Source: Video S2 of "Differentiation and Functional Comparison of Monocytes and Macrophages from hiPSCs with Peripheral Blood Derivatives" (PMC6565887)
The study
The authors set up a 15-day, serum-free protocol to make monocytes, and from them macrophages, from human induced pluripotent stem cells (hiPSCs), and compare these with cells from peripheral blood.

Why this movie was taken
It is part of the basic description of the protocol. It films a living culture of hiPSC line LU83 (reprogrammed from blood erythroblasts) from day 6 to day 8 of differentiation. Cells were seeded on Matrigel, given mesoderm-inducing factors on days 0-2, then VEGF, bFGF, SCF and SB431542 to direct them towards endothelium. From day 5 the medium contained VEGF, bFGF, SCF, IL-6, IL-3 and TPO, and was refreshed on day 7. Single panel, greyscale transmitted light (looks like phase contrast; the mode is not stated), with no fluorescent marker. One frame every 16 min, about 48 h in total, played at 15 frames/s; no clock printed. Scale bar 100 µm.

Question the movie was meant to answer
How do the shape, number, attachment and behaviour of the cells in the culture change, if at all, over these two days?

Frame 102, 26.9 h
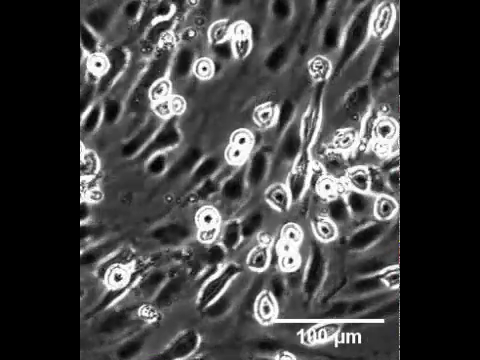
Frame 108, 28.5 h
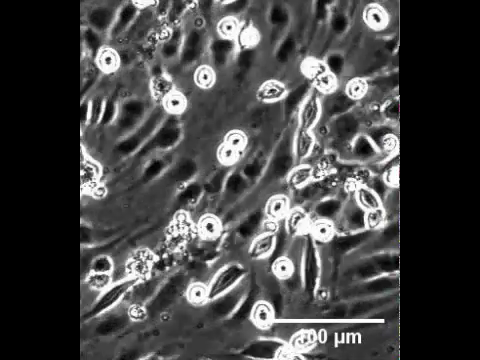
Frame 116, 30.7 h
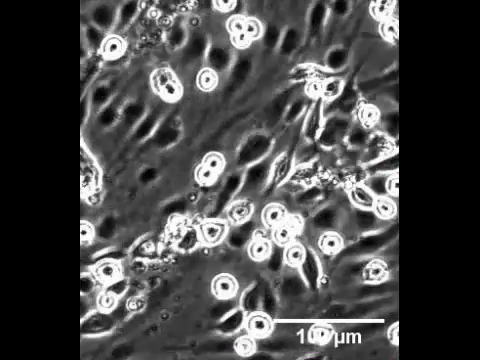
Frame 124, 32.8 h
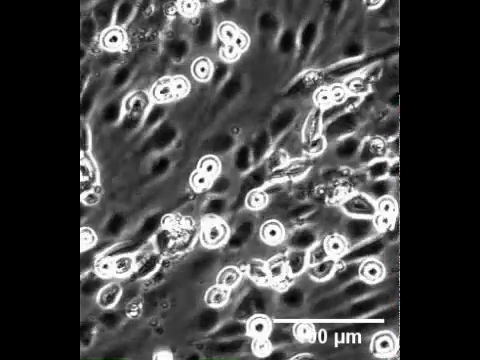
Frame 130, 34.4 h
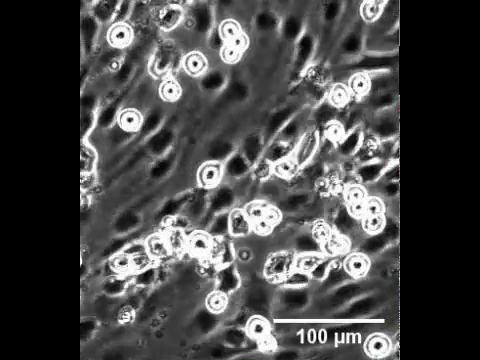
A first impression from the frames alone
The main round-cell clusters build up where granular death debris lay earlier. Seen: granular, blebbed material lies at the upper left by about 26.9-30.1 h, at the lower left from about 28 h, and right of centre from about 28.5 to 39 h. Compact cells later gather on or beside each patch, at about 36-38 h, 34-38 h and 37-44 h respectively. The debris thins or becomes hidden as they do. The large flat area without debris stays almost free of round cells. Known: dying cells release attractant signals, and early myeloid cells can engulf debris. Inference: debris may attract or trap loose cells, early phagocyte-like cells may already be present, or local stress may cause both death and rounding. The notes record death and clustering but do not link them in space. Three foci in one field cannot rule out chance.

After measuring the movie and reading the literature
Blood-cell clusters build up near old cell debris
In one filmed dish of human stem-cell-derived blood-forming endothelium, round blood-like cells increase at three places that also hold debris of dying cells, but they were just as close to those places earlier, so the film gives no good evidence that debris draws or holds them.

The first reader saw round cells gathering at three places where dying cells had left granular debris, and suggested that debris might attract or trap them. The places are real, but the order fits at only one of three, and the test that matters most came out against the link.

The culture is hemogenic endothelium giving off blood progenitors, as the paper says. Round cells rise at all three places, for example from 1.1 to 9.1 at the upper left between frames 102-120 and 141-160, but they rise across the field too.

At the lower left, two or three round cells stood there from about frame 74, before the large debris mass of frames 104-106; small granules were already present. Right of centre, debris and round cells were neighbours by frames 48-60. Only at the upper left does lasting debris come well before the crowd.

Late round cells do lie close to debris at short range: 27% within 15 px against 15% by chance, p = 0.007, fading to p = 0.09 at 30 px. This speaks for a shared location. But the share was already 28% at frames 72-98 and did not grow (p = 0.61). With earlier round cells held constant, debris adds little (0.17, p = 0.17); earlier round cells predict late ones with debris held constant (0.57, p = 0.0045) (all). That may partly be the same cells staying put. In 277 track segments there was no net approach to debris (p = 0.28).

One compact triplet formed without a debris patch, by one division and one neighbour joining. One lasting granular body lost its round neighbours, while two others gained some.

The best account is ordinary: blood-like cells appear in certain parts of the sheet, divide and stay together, and cells die in the same parts. The positions are seen; cell identity, cause and engulfment are untested, since there is no marker. Thinning of debris may only be cells covering it.

A small trapping effect is not excluded. Debris was marked by hand, the detector sometimes marks granular bodies, some debris predates my early window, and with clumped cells the test found a 30% effect in only 11 of 30 simulations. The other movies cannot test it.

Figure 1, Figure S1 and the text retrieved show emergence but no debris link. The nearest paper opened, PMC6234921, describes blood-cell clusters around hemogenic patches in culture. What remains new is an unproven co-location in one field, which I score low.

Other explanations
1. Debris, or a sticky damaged patch, passively holds cells. For: short-range co-location; upper-left cells touch granular material at frames 130-148. Against: closeness did not rise from early to late (p = 0.55-0.66), but power is low and some debris existed before the early window, so it is not excluded. About 0.13.
2. Debris attracts cells. Against: no net approach in 277 segments (p = 0.28). About 0.04.
3. Early phagocytes clear debris. For: debris thins or is hidden; a flattened cell moves onto upper-left debris at frames 128-138. Against: engulfment never resolved; CD45+ CD41a- CD235a- myeloid cells are only a small share even at day 9. About 0.03.
4. Chance placing of three foci in one field. For: p = 0.09 at 30 px. Against: p = 0.007 at 15 px, unless detector hits on granular bodies cause it. About 0.15.
Deciding tests that cannot be run here: many fields, apoptosis and engulfment reporters, caspase block.

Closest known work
Nearest opened: PMC6234921 (passages): human ES-cell-derived endothelium in culture shows clusters of endothelial cells undergoing transition surrounded by hematopoietic clusters (its Figure 2D, caption read). Same: blood-cell clusters form locally at hemogenic patches. Differs: other protocol, stills, no debris mapping in the passages read.
PMC6565887 (opened): same culture; HPC emergence, no debris link.
PMC11772937 (passages): floating HPCs increase over days 5-7; dead cells only as troubleshooting; no spatial link.
PMC9524573 (abstract and passages): zebrafish macrophages touch or engulf nascent blood stem cells; in vivo with true macrophages, not clusters at debris.
PMC10484973 (search listing only): human endothelial-to-blood transition.
Left as new: only an unproven short-range co-location of debris and round cells in one field.

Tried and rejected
A synthetic ring template failed; one averaged from real cells worked better. Automatic debris detection was too weak, so debris was marked by hand. Single-frame p values jump (0.002 at frame 170, 0.63 at frame 150), so windows were pooled. My first single-run power check (p = 0.007 at 20%) was too hopeful: over 30 runs 20% was detected 12 times with independent cells and 5 with clumped cells. Drift by registration mixes with cell flow and was not applied.

